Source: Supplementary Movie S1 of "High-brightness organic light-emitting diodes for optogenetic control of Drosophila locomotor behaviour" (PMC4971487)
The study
The authors build organic light-emitting diodes (OLEDs) in blue, green and orange and test whether they give enough light, at a suitable wavelength, to act on channelrhodopsin in live Drosophila larvae. Channelrhodopsin is a light-gated ion channel that can make neurons fire.

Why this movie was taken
It is the example recording for the blue OLED (emission peak 464 nm). One third-instar larva, OK371-GAL4/UAS-H134R-ChR2, expresses ChR2(H134R) in motor neurons and was raised on food with all-trans-retinal, the channel's cofactor. It lies in a small silicone chamber of 5% sucrose above the OLED. Single greyscale view, reflected red light (>600 nm), 4x objective; no fluorescent marker. The methods give 5 V pulses, 5 s on and 5 s off, over 60 s; OLED-on periods can be recognised in such movies from the image intensity over the OLED. Field 2 x 5 mm. The printed clock runs from 0.0 to 59.8 s; distinct images seem to be about 0.2 s apart, although the methods state 10 frames per second. Which end is the head is not labelled.

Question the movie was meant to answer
Does the larva's posture or movement change with the blue OLED pulses, and if so how, and with what timing?

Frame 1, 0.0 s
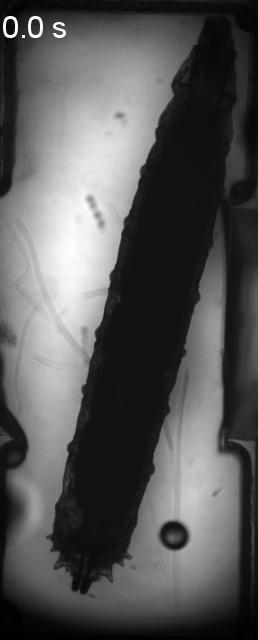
A third-instar larva moves by waves of muscle contraction: motor neurons in the ventral nerve cord fire in sequence from segment to segment, releasing glutamate onto body-wall muscles that press on a fluid-filled body cavity, so shortening one segment can lengthen its neighbours. In this animal OK371-GAL4 puts ChR2(H134R) in those motor neurons. Blue light should open the channel, let cations in and depolarise the cells; if the OLED is bright enough, many segments should contract together instead of in sequence. The red viewing light lies largely outside the channel's sensitivity, so it should let the larva be watched without driving it.

The larva now lies long and slender, nearly spanning the chamber, with no segment obviously bunched, which fits body-wall muscles that are not in a general contraction. Anatomy identifies its ends: the tapering end is the head and thorax, stretched forward against the chamber wall, while the blunt end carries the paired posterior spiracles within a ring of fleshy papillae. Small bumps along the flanks repeat at segmental intervals and will help show local shortening. One frame cannot tell whether the larva is resting or between crawling waves, nor, without a brightness comparison, whether the OLED is on.

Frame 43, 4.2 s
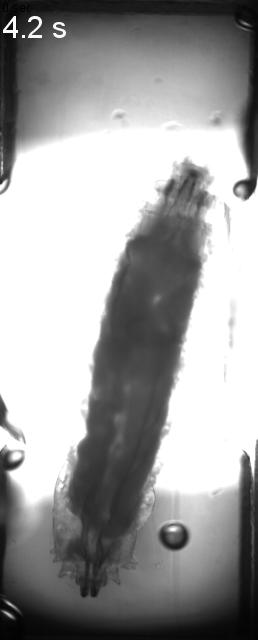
The larva has gone into a rapid whole-body contraction, as expected if blue light opens ChR2 and makes motor neurons fire in many segments together. Until 3.6 s the OLED was off and the animal stayed stretched, with slight movements of head and thorax but no crawling wave. The OLED lit up between 3.6 and 3.7 s. By 3.8 s the head and thorax were starting back, and by 3.9 s the whole trunk was sliding tailward, most at the front and least at the tail. By 4.2 s the body was about a fifth shorter. The head was pulled back from the chamber wall while the spiracles barely moved, so the tail probably served as the anchor.

That timing leaves room for the front to lead by about 0.1 s, but not for a slow wave passing from segment to segment. It cannot exclude a natural response to blue light, which larvae sense through Bolwig organs and body-wall neurons and can answer by backing away (PMC7605633); sustained shortening and release at light-off would favour ChR2. The bright light shows the two tracheal trunks leading to the spiracles, but its glare erodes the outline, so body width cannot be compared.

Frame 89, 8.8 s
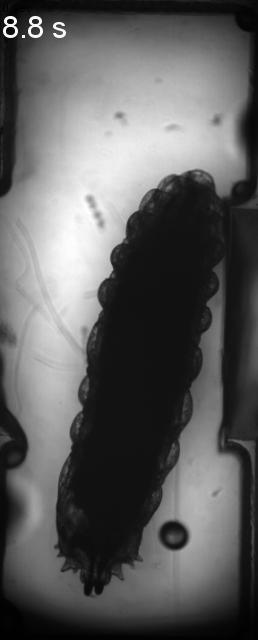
The larva's body wall is held in a sustained contraction for as long as the light is on. After the fast shortening, the head drew back a few percent of body length more by about 5.7 s, then stayed almost still until at least 8.0 s, with no crawling wave or head sweeping. This steadiness favours continuous ChR2 drive of motor neurons over natural blue-light avoidance, in which larvae usually turn or crawl away; without a control animal it is not proof.

The OLED went off between 8.0 and 8.8 s, yet the larva is still short. With the glare gone, the segments bulge in a row along both flanks and the front is blunt, its head and thorax drawn in. Muscles pulling segment borders together around an incompressible body fluid would produce this shape. In other work ChR2(H134R) closes within tens of milliseconds, so the remaining shortness probably reflects slower muscle relaxation and re-extension. Release is not yet visible.

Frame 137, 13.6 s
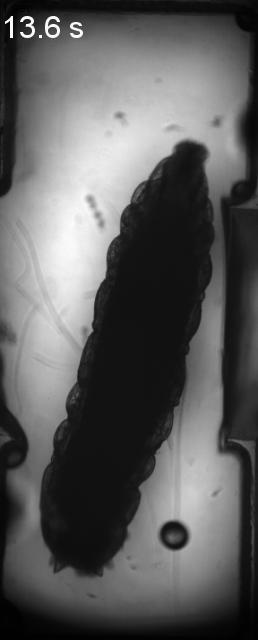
The larva's motor system is coming back under its own control, in stages, with the OLED still off. For roughly the first 0.8 s the front stayed blunt and still. Between 9.6 and 10.4 s the head everted, exposing its paired lobes, and the thorax then lengthened and tapered as the anterior flank bulges flattened. This probably reflects relaxing longitudinal muscles, with body-fluid pressure pushing the head out. Release at light-off supports ChR2 drive, but a delay of almost a second far exceeds channel closure, so muscle and circuit recovery probably set the pace.

Recovery is partial: the body regained only about 7% in length by 11 s and remains well short of its initial stretch. From then on the tail drew forward by about 7% of body length, also shifting sideways, while the head advanced by only about half as much and moved out of focus, so the animal became slightly shorter again. The spiracles had disappeared from view by 13.6 s. Hind segments shortening in the dark suggest resumed motor activity. Forward crawling waves run from tail to head in other work (PMC3247229), so this may be the start of one, although the tail may also be tilting and no wave has yet travelled along the body.

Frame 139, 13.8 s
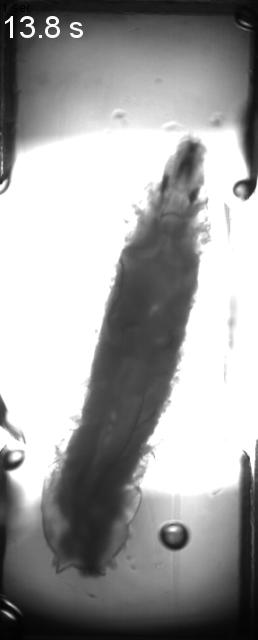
The second blue pulse has reached the motor neurons, but the body wall has not yet answered. The OLED came on between 13.6 and 13.7 s, and at 13.8 s the tail is still in place and the head still extended. If anything, the head tip has edged forward by about 1% of body length, perhaps the last of its re-extension. In other work ChR2 opens within milliseconds, so the delay probably lies in motor neurons reaching threshold and muscles building force against the fluid-filled body. The larva meets this pulse only partly re-extended, leaving less length to lose than the first time.

The hindmost segments lie beyond the brightest area, but the ventral nerve cord, which in larvae lies toward the front, is probably well lit, so their motor neurons could still be driven. Light passing through the head reveals its dark cephalopharyngeal skeleton. Glare erodes the flanks, so the narrower outline is not evidence of muscle action.

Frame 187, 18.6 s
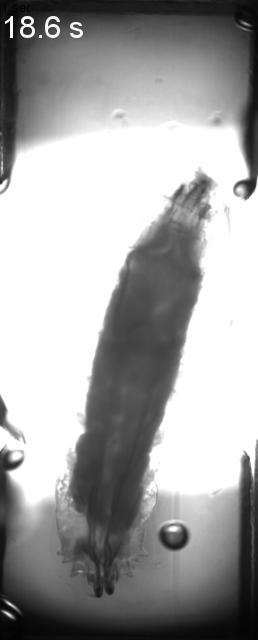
The motor neurons answer the second pulse by pulling the head and thorax in, but the body shortens far less than before: about 5% end to end by 16.2 s, against about a quarter in the first pulse. The head withdraws in two steps. It telescopes into the thorax by about half its final amount by 14.4 s and pauses until 14.8 s; then it moves back again until about 16.5 s, when trunk and tail also slide rearward by about 2% of body length. The larva began partly shortened, which probably explains much of the smaller response; depressed synapses or tired muscles could add to it.

The tail swings back and re-exposes its spiracles and tracheal trunks by 14.6 s, undoing most of its forward shift before the pulse. Broad muscle co-contraction probably straightens it, although this unfolding also hides some shortening.

From about 17.3 s the head creeps forward, and by 18.6 s the body has regained about 2% in length with the light still on. The trunk and tail edge forward too, so about half of the head's advance is the whole animal shifting. Drive is perhaps waning as ChR2 desensitises, or force is falling; a voluntary movement remains possible.

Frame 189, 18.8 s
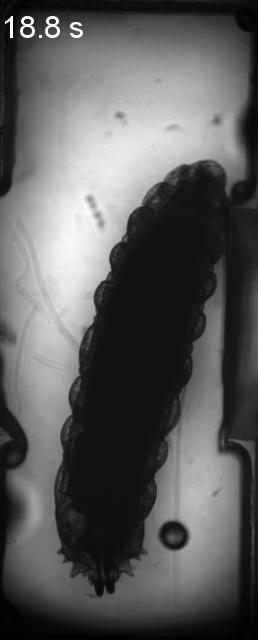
The second pulse has ended, but the body wall is still contracted: blue drive of the motor neurons stopped between 18.6 and 18.7 s, about 5 s after it began. At 18.8 s the spiracles have not moved and the front shows no clear release. This is too early to expect one, since the head stayed still for about 0.8 s after the first pulse, so closing ChR2 probably outpaces muscle relaxation again.

With the glare gone, the segments bulge along both flanks up to a blunt, drawn-in front. The anterior bulges had flattened before this pulse, so their return shows that it did shorten the front segments again, even though total length changed little. The head's slender look under the light was partly erosion of its translucent tissue. The further advance of its tip now, by 2–3% of body length, is therefore probably outline reappearing rather than extension, and comparisons of length between light and dark carry a similar error.

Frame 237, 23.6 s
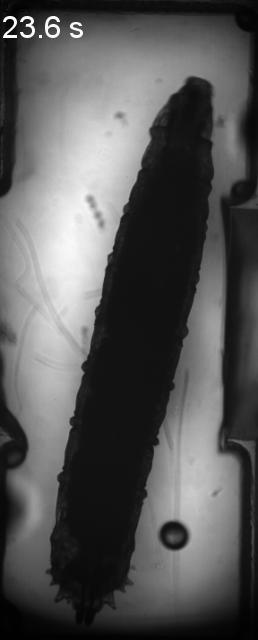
The larva's body wall releases more fully than after the first pulse: with the OLED off throughout, the animal lengthens by about a quarter, bringing it close to its initial stretch. The head everts by 19.6 s, within a second of light-off, and length rises about 8%. Lengthening then slows until about 22 s and quickens again as the hind segments extend.

The flank bulges flatten from front to back: the anterior half is nearly smooth by 20.4 s, while posterior segments stay rounded until about 22 s. Longitudinal muscles probably relax in that order, with fluid pressure and elastic cuticle restoring the long, narrow shape. Meanwhile the whole animal bows: by about 20.4 s the head and the tail have both swung toward the same side, and the curve unwinds by 22.5 s. Left and right muscles may be letting go unequally, or this may be a self-driven bend as motor activity resumes. No contracted band travels along the body, and the head advances while the tail finally slides backward by about 4% of body length, so this is re-extension rather than crawling.

Such recovery shows that the earlier incomplete release was not lasting damage. The next pulse can test whether starting length or fatigue limited the second response.

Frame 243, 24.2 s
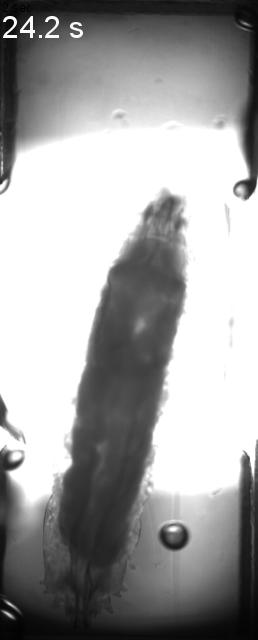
The motor neurons answer the third pulse with a strong whole-body contraction, now clear in its timing. The OLED came on between 23.6 and 23.7 s, the head barely moved by 23.8 s, and it then withdrew by about 5% of body length every 0.1 s before slowing at 24.2 s. The larva is already about a fifth shorter, although glare may hide a little of the head tip.

Internal structures in the anterior trunk slide tailward together with the head, within 0.1 s, while the spiracles stay anchored. The head and thorax telescope most and the trunk shortens less. No contracted band travels along the body, which supports near-simultaneous ChR2 drive of many segments. The onset lag of 0.1 to 0.2 s probably covers motor neuron spiking and muscle force build-up, and seems short for natural light avoidance.

Starting almost fully stretched restored most of the response, so incomplete re-extension, more than lasting fatigue, probably limited the second pulse.

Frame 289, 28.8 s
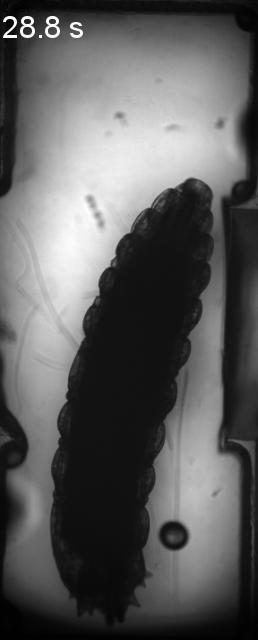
The larva's body wall reaches full shortening under the third pulse but cannot hold it. The head withdraws a further 5–6% of body length by 25.0 s, a total of about a quarter, as in the first pulse. It holds until about 25.7 s, then creeps forward, slowly at first, so that the body regains roughly 6% by 28.0 s with the OLED still on. The head and its skeleton slide out of the thorax first. From about 27 s the trunk and tail edge forward as well, by about 2% of body length, so part of the head's advance is the whole animal shifting.

The first pulse showed no such sag. The second lost a similar share of its head withdrawal, about a quarter against a fifth here, though the movement was much smaller. A recurring loss suggests weakening drive more than a chance movement: ChR2 desensitisation incompletely reversed in the dark, transmitter depletion, or muscle fatigue. Peak shortening is spared while endurance is not.

The OLED went off between 28.6 and 28.7 s. Bulging segments along both flanks show the trunk is still contracted; the head's apparent further advance may partly be translucent tissue reappearing.

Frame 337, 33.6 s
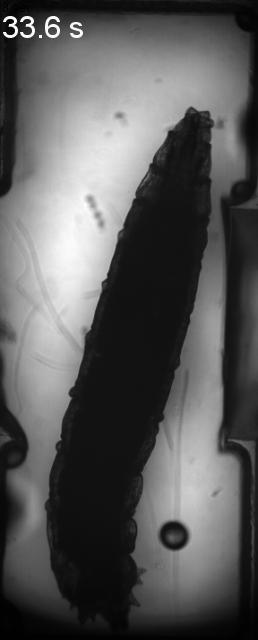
With ChR2 drive removed, the larva's body wall releases in two phases, much as after the second pulse. The OLED stays off, and the head, still drawn in at 28.8 s, has everted its paired lobes by 29.6 s, about a second after light-off. Length rises by about 13% by 31.2 s, hardly changes until 32.8 s, then gains another 2%, while the tail hardly moves lengthwise.

The flanks flatten from front to back again, and the trunk narrows as it lengthens, as a fluid-filled body of constant volume should. The body also bows as it did after the second pulse, with head and tail swung to the same side by 29.7 s and the curve gone by about 31 s, so a transient bend seems to be part of release in this animal. The early phase is probably muscle relaxation with pressure and cuticle recoil. During the pause one anterior segment keeps a bulge on one flank; it flattens by 33.6 s as the head advances, suggesting leftover or renewed local muscle tone. No crawling wave appears.

The weaker hold during the third pulse did not prevent prompt release. The hindmost segments remain rounded, so release is incomplete, but the larva enters the next pulse well extended.

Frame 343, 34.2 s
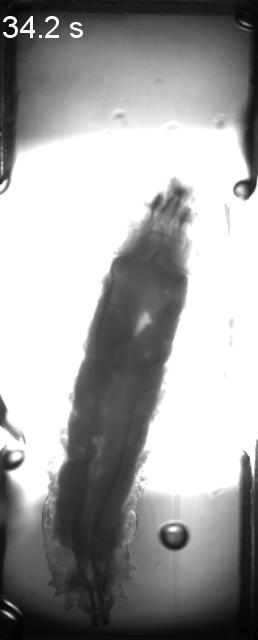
ChR2-driven motor neurons start a fourth contraction, this time building more slowly. The OLED comes on between 33.6 and 33.7 s; the head is still in place at 33.8 s and moving by 33.9 s, matching the earlier short lag. It withdraws about 4% of body length per 0.1 s at first, then less steadily. By 34.2 s the body is about 13% shorter, against a fifth at this point in the third pulse, and the head is still retreating. A less extended start probably explains part of this; reduced ChR2 current or tired synapses and muscle could add to it.

The head skeleton slides into the thorax, while the trunk shortens less and its front end broadens under unchanged light, as expected for a fluid-filled body of constant volume. Meanwhile the tail swings into line and exposes its spiracles, as in the second pulse, supporting contraction on both sides rather than a directed turn. No travelling wave appears.

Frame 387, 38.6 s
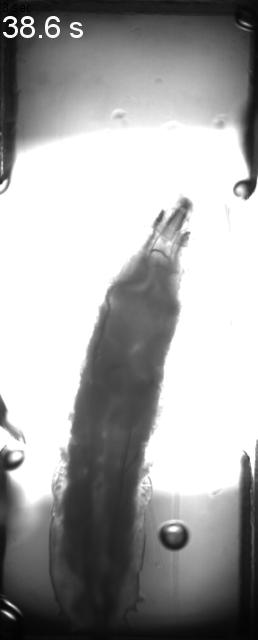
The motor neurons complete the fourth contraction but again cannot hold it. By 34.9 s the head has withdrawn a further 6–7% of body length, making total shortening about a fifth, slightly less than in the third pulse. It holds until about 35.7 s, then creeps forward, regaining 3–4% by 38.6 s under continuing light as its skeleton slides out. From about 37 s the trunk and tail also slide rearward almost as one unit, by another 3–4%, carrying the spiracles out of view at the dim margin. In all, roughly a third of the shortening is lost, and the new length appears mostly between the head and the front of the trunk. A repeated sag favours waning drive or muscle force over chance movement.

Meanwhile the trunk bows steadily to one side. The curve is already visible by about 35 s, deepens to roughly 30 degrees by 36.5 s as the tail swings past the body axis, and mostly straightens by 38 s. Left and right muscles may be pulling unequally from early in the pulse, or the larva's own circuits are adding a bend, perhaps with some roll. The tail's alignment at the start of the pulse is therefore only weak evidence for bilateral contraction.

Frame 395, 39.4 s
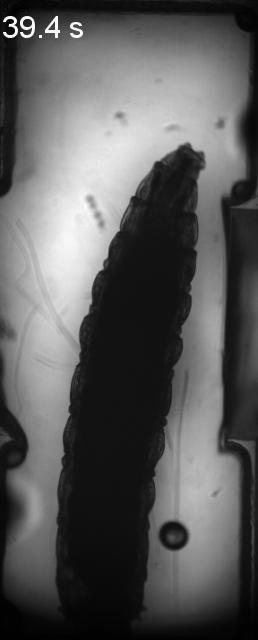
The larva's body wall lets go within a second of the fourth pulse ending, and this time the release itself can be followed. The OLED goes off between 38.6 and 38.7 s. Blunt front and bulging flanks then show front and middle segments still contracted. The head barely moves until 38.9 s, creeps forward by 39.1 s, then advances about 2–3% of body length per 0.1 s, gaining roughly 10% by 39.4 s. Its paired lobes unfold on the way.

That lag exceeds the tens of milliseconds ChR2(H134R) needs to close in other work, so muscle relaxation probably sets it. Fluid pressure may push the head out once longitudinal tension falls low enough, although the late acceleration leaves room for active squeezing by other body-wall muscles.

The thoracic segments lengthen and flatten first while mid-trunk bulges persist and the hind end scarcely shifts, repeating the front-to-back order. Waning force under light has not slowed release.

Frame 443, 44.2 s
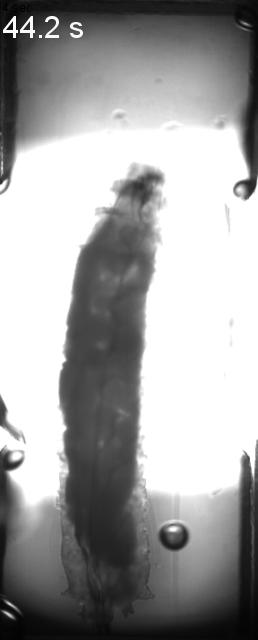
The larva's body wall finishes re-extending in the dark, and its motor neurons then launch a fifth contraction. The head advances about 6% of body length by 40.2 s, barely moves until 41.8 s, then gains another 3% by 43.4 s, repeating the fast phase, pause and late phase. Flank bulges flatten from front to back, though one thoracic segment stays rounded until about 42 s. From about 42.6 s the tail and the front half shift to opposite sides, still in darkness, so the straight body turns slightly. This is probably the larva's own motor activity or passive recoil, so changes of alignment are not purely light-driven.

The OLED comes on between 43.6 and 43.7 s, and the head moves from about 43.9 s. By 44.2 s it has withdrawn about 12% of body length and the spiracles are exposed. This time the hind end is not an anchor: the tail is pulled forward by about 3%, so the body shortens from both ends, by about 15% in all. That is close to the fourth pulse at the same stage and slower than the third. Because the larva started well extended, weaker ChR2 drive, tired synapses or muscle now seem likelier than a short start to explain the slower onset, although glare may distort the head tip.

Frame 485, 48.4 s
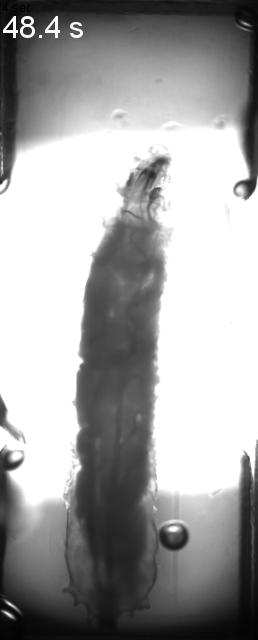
ChR2-driven motor neurons complete a fifth contraction of about the same size as the fourth, and the front of the body then gives way under unbroken light. By 44.9 s the head has withdrawn by about 16% of body length while the tail has been pulled forward by about 6%, so the body is roughly a fifth shorter. Less head movement here means a slipping hind anchor rather than a weaker pull.

The head holds only briefly. It re-emerges from about 45.3 s, steadily until about 47.5 s and then slowly, regaining about 6% of body length by 48.4 s. Until 47 s this is local: the head and its skeleton slide out while the trunk stays drawn back. Probably thoracic muscles or their synapses weaken first, letting pressure from the still-contracted trunk push the head forward. Then the tail slides rearward by 3–4% too, so roughly two-fifths of the shortening is lost before the light goes off, a larger share than in the third or fourth pulse.

The trunk had bowed to the same side as in the fourth pulse as soon as it shortened, by about 44.5 s. From about 46.5 s it straightens and shifts sideways. Uneven left–right force could cause the bow and its loss, but so could the larva's own motor activity.

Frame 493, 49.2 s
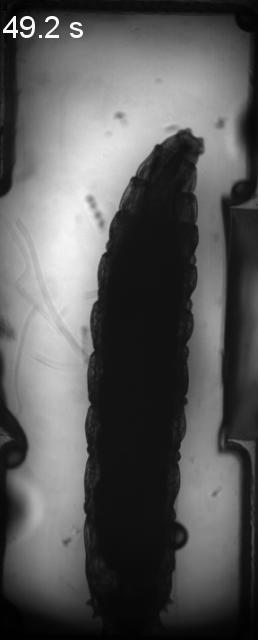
The larva's body wall begins releasing after the fifth pulse, this time pushing out at both ends. The OLED goes off between 48.6 and 48.7 s, yet the head stays put until about 48.9 s, again a lag longer than ChR2 closure. It then advances about 3% of body length by 49.2 s, exposing its lobes as the thorax tapers, while the tail papillae slide rearward by perhaps 2%. Half a second after the fourth pulse the head had gained about 5%, so this release is only a little slower, perhaps because the head had already regained much of its length under the light.

The bulges along both flanks confirm that the trunk was still shortened after the head had given way. The body also shifts sideways, starting before the head moves, and one flank becomes more scalloped instead of flattening. This may be some roll or uneven left–right release as the larva's own motor activity returns; no crawling wave appears.

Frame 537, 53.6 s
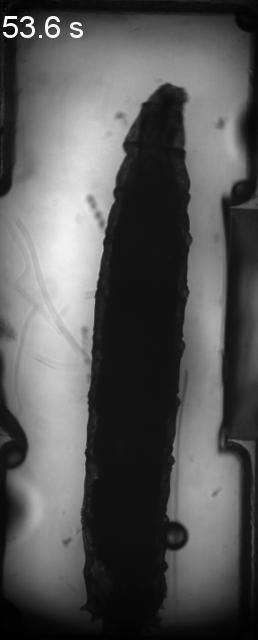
The larva's body wall completes its release in the dark, with the quick part soon over. The head advances about 6% of body length by 49.9 s, then only creeps, gaining roughly 3% more by 53.6 s. This replaces the clear pause seen in earlier releases with slow continuous extension. The early phase is probably longitudinal muscles losing tension under fluid pressure, and the later creep residual muscle tone fading or cuticle slowly recoiling.

The mid-trunk flanks are nearly smooth by 50.7 s and the hind bulges subside later, while the trunk narrows as it lengthens. The flank that had become more scalloped also flattens, so uneven or delayed release now looks likelier than lasting roll. One thoracic segment behind the head again stays rounded longest at the front.

No crawling wave or head sweep appears, and the head remains short of the end wall it first reached. The next pulse will therefore start from a relaxed but not fully stretched body, so a smaller response would not by itself show fatigue.

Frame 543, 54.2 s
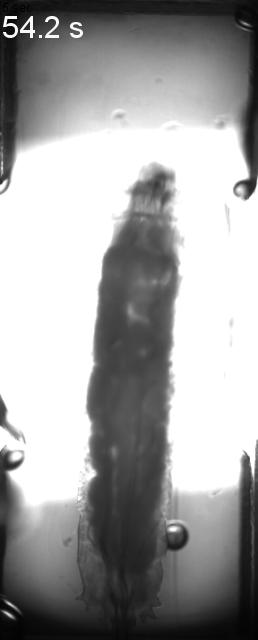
ChR2-driven motor neurons launch a sixth contraction, and the muscles can still shorten the body quickly. The OLED comes on between 53.6 and 53.7 s, the head stays put through 53.8 s, and it withdraws from 53.9 s, keeping the earlier short lag. Its retreat accelerates to about 5% of body length per 0.1 s, near the third pulse's speed. By 54.2 s the larva is about 15% shorter and still contracting, at least matching the fourth pulse at this stage despite an incomplete stretch. Fatigue therefore has not steadily slowed onset; whether peak and hold have weakened remains open.

The front leads: the head moves first, and the fold behind the first thoracic segments follows about 0.1 s later. Roughly 70% of the shortening lies ahead of that fold, while the tail barely moves. The thin front probably meets less resistance than the trunk, or its motor neurons are recruited slightly earlier, so my "near-simultaneous" drive should allow for this small offset.

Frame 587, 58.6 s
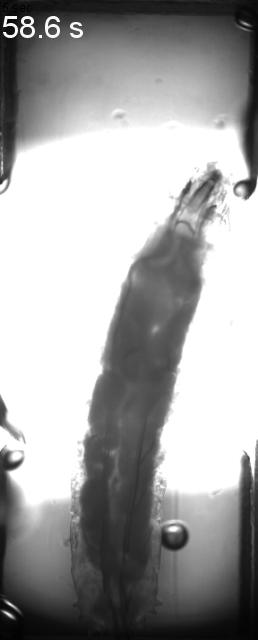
The motor neurons complete a sixth contraction about as large as the fourth and fifth, then the hold fails and the body swings to one side. By 54.9 s the head has withdrawn about 6–7% more, for a total of just over a fifth with the tail nearly fixed, despite the incomplete starting stretch. Peak shortening is therefore well maintained late in the series.

The head regains only 1–2% by 56.4 s, then re-emerges faster after 57.5 s, so that roughly a third or more of the shortening is lost by 58.6 s with the OLED still on. The head and its skeleton slide out while the trunk follows less, again suggesting that the front loses force first.

The trunk bows as soon as it contracts, to the same side as in the fourth and fifth pulses, so left and right muscles may shorten unequally from the start. Between 56.4 and 57.1 s the already bowed trunk pivots about its anchored tail, carrying the head and front half to one side, where they stay. This later swing is not a deeper bend. Unequal fading of muscle force could drive it, but the larva's own turning or avoidance behaviour could add to it. Shifting tracheal lines suggest some roll as well.

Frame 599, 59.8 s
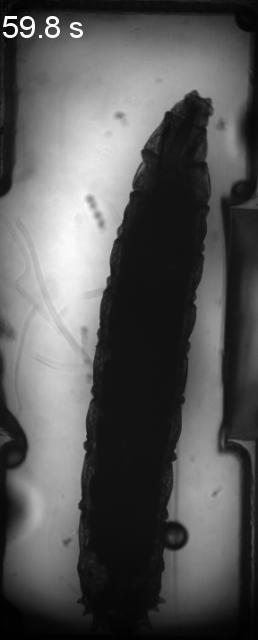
The larva's body wall releases after the sixth pulse, and its bend straightens along with it. The OLED goes off between 58.6 and 58.7 s. The blunt front and scalloped flanks show segments still contracted, and the head barely moves until about 59.0 s, repeating the lag attributed to muscle relaxation. It then advances about 3–4% of body length per 0.2 s before slowing, roughly 12% in all by 59.8 s, as its lobes unfold.

The thoracic segments lengthen most, the trunk narrows and the tail stays nearly fixed. The head at first pushes out further to the side along the bow; only after about 59.3 s does the front half swing back quickly toward the body axis. Unequal left–right tension that fades with release fits this, but the larva also bowed in darkness after the second and third pulses, so active bending and straightening remain possible.

The movie ends with mid-trunk bulges remaining and release unfinished. Every one of six pulses brought shortening within a fraction of a second and release after light-off, with holds sagging from the second pulse onward. This fits ChR2-driven motor neurons, but one animal without a retinal-free or ChR2-free control cannot exclude natural blue-light responses.

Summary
Motor neurons in the larva's ventral nerve cord drive body-wall muscles that act against a fluid-filled body. Here they carry ChR2(H134R), so blue light should depolarise many of them together and shorten the whole animal. The larva starts stretched and stays so until the first pulse (about 3.6 s), when it shortens by about a quarter and holds with almost no sag. Further pulses begin near 13.6, 23.6, 33.6, 43.6 and 53.6 s, each lasting 5 s. Shortening is only about 5% in the second, which starts incompletely re-extended, then about a quarter, and close to a fifth in each of the last three.

The head and thorax telescope most, while the tail mainly serves as the anchor; in the fifth pulse it slips and is pulled forward by about 6% of body length, so the body shortens from both ends. From the second pulse the hold sags under light; in the fifth and sixth roughly a third to two-fifths of the shortening is lost. After each light-off the head everts and the flank bulges flatten, mostly from front to back, probably through muscle relaxation and fluid pressure. No crawling wave travels along the body, yet by the end the tail lies nearly a tenth of a body length further back than at the start.

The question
Yes: posture changes with every blue pulse. The head starts retracting 0.1–0.3 s after light-on each time; most shortening is done within about 1 s, except in the slower second pulse. Release begins about 0.2–0.4 s after light-off in the last four pulses and about 0.8 s after the first; after the second the head was already creeping forward. Full re-extension takes several seconds or stays incomplete. Compare the stretched larva at 0.0 s with the contracted one at 8.8 s and the re-extended ones at 23.6 and 53.6 s.

The movie answers clearly for timing and posture, but only partly for cause: without retinal-free or ChR2-free larvae, natural blue-light responses remain possible, and backing away is one of them (PMC7605633). In other work the same driver and opsin under 5 s on, 5 s off blue light also gave a robust pattern of contraction and relaxation (PMC13183466), which supports ChR2 drive. Glare hides about 2–3% of the head's length under light, so exact lengths are uncertain.

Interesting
The hold fails under steady light although peak shortening is largely kept. At 48.4 s the head has re-emerged while the front trunk stays drawn back. ChR2 desensitisation, synaptic depression or muscle fatigue could explain this. ChR2(H134R) recovers only partly over 3 s in the dark in cultured cells (PMC3772068), whereas larvae in another study kept contracting for 20 min of shorter pulses with little loss (PMC13183466), so muscle fatigue within a minute is not the obvious choice. I am confident of the sag, not its cause. Recording motor neuron spikes and muscle junction potentials during identical pulses, and varying the dark interval, would separate them.

Release runs mostly from front to back, often with a fast phase, a pause and a slow phase. The pattern recurs, but its cause is uncertain: segments may differ in muscle relaxation or stiffness, or the larva's own circuits may resume in order. Imaging muscle calcium by segment, with and without the nerve cord cut from the muscles, would test this.

The body bows repeatedly, always to the same side: from early in the fourth, fifth and sixth contractions, and in darkness during release after the second and third. Left and right muscles may shorten and release unequally, or the chamber, roll or turning may contribute; confidence in any one cause is low. Bilateral muscle calcium imaging and retinal-free controls would help.

